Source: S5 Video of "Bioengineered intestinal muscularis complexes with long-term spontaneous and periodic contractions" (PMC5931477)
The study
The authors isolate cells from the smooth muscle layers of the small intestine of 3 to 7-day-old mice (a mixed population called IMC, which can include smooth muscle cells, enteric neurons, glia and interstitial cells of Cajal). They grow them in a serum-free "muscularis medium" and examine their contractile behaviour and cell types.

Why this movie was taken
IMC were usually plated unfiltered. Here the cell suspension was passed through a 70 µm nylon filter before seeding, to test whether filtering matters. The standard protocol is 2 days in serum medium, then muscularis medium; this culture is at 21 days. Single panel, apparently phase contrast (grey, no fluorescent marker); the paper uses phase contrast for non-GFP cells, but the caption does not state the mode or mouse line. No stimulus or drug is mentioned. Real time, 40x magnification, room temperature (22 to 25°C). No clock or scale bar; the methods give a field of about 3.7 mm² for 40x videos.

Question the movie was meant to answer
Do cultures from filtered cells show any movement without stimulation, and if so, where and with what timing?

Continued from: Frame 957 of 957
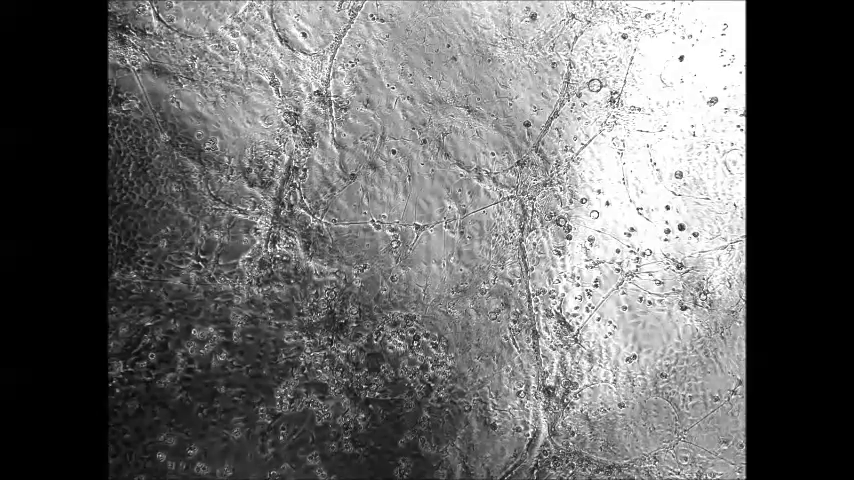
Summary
Filtered muscularis cells have formed a sheet with cords and nodes that contracts unprompted at several separate sites. Muscle around the left-hand node draws its legs and attached rounded cells inward by about 30 to 40 µm, holds, then relaxes as the stretched sheet recoils. It makes 16 full contractions, peaking from frame 27 to frame 859. Intervals shorten from 76 frames to 44–54, then lengthen to about 60. After that it relaxes and shows only one faint movement, near frame 917.

The right-hand node is a second focus from the very start: tissue converges on it from both sides 15 times, at a slower pace (about 63 frames against 55). The strip beside the lower right-hand cord contracts six times, and a far-right clump and tissue at the top of the right-hand cord act occasionally. Calcium entry and myosin activation, followed by calcium removal and dephosphorylation, probably drive each cycle. Slow waves from interstitial cells of Cajal could set the pace, but self-exciting muscle or neuronal input remain possible.

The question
Yes: filtered-cell cultures move without stimulation, and the movie shows this clearly. Movement centres on the left and right nodes, the strip beside the lower right-hand cord and two less active patches, while free cells and the sheet between the nodes stay almost still. A companion culture kept in serum medium shows no movement of this size at days 7 and 14. Timing is rhythmic but not strictly regular: 44 to 76 frames between left-hand beats, 40 to 82 between right-hand beats, and 134 to 230 between strip contractions. If this file plays at 30 frames per second, as companion real-time clips do, the nodes beat roughly every two seconds, about 30 times a minute, near the mouse slow-wave rate of about 40 per minute in vivo (PMC7817771).

The answer on timing in seconds depends on that assumed frame rate. Whether filtering changes the activity is not answered, because this is one field without a matched unfiltered comparison or cell markers.

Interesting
First, the two nodes contract together in the opening beat but then slip through every phase of each other's cycle, and the strip fires on a third schedule. They therefore probably have separate drives with weak coupling. I am confident of the independence, not of the pacemaker's identity. Two-site calcium imaging with gap-junction blockers, or cutting the connecting strand, would test this.

Second, the left node relaxes least when it beats fastest: at its quickest it keeps more than half of its shortening between beats, and longer intervals go with deeper relaxation. Relaxation is probably cut short, leaving residual tone. I am fairly sure of the link, though shifting cells blur the resting position. Calcium imaging with calcium removal to define full relaxation would distinguish tone from displacement.

Third, the left node nearly stops after frame 859 while the right side continues, yet a faint movement comes about 58 frames later, when a beat was due. The pacemaker may still fire with the muscle failing to follow, or the tissue may be tugged from elsewhere. My confidence is low to moderate. Longer recordings with calcium imaging, at room temperature and 37°C, would show whether activity resumes.

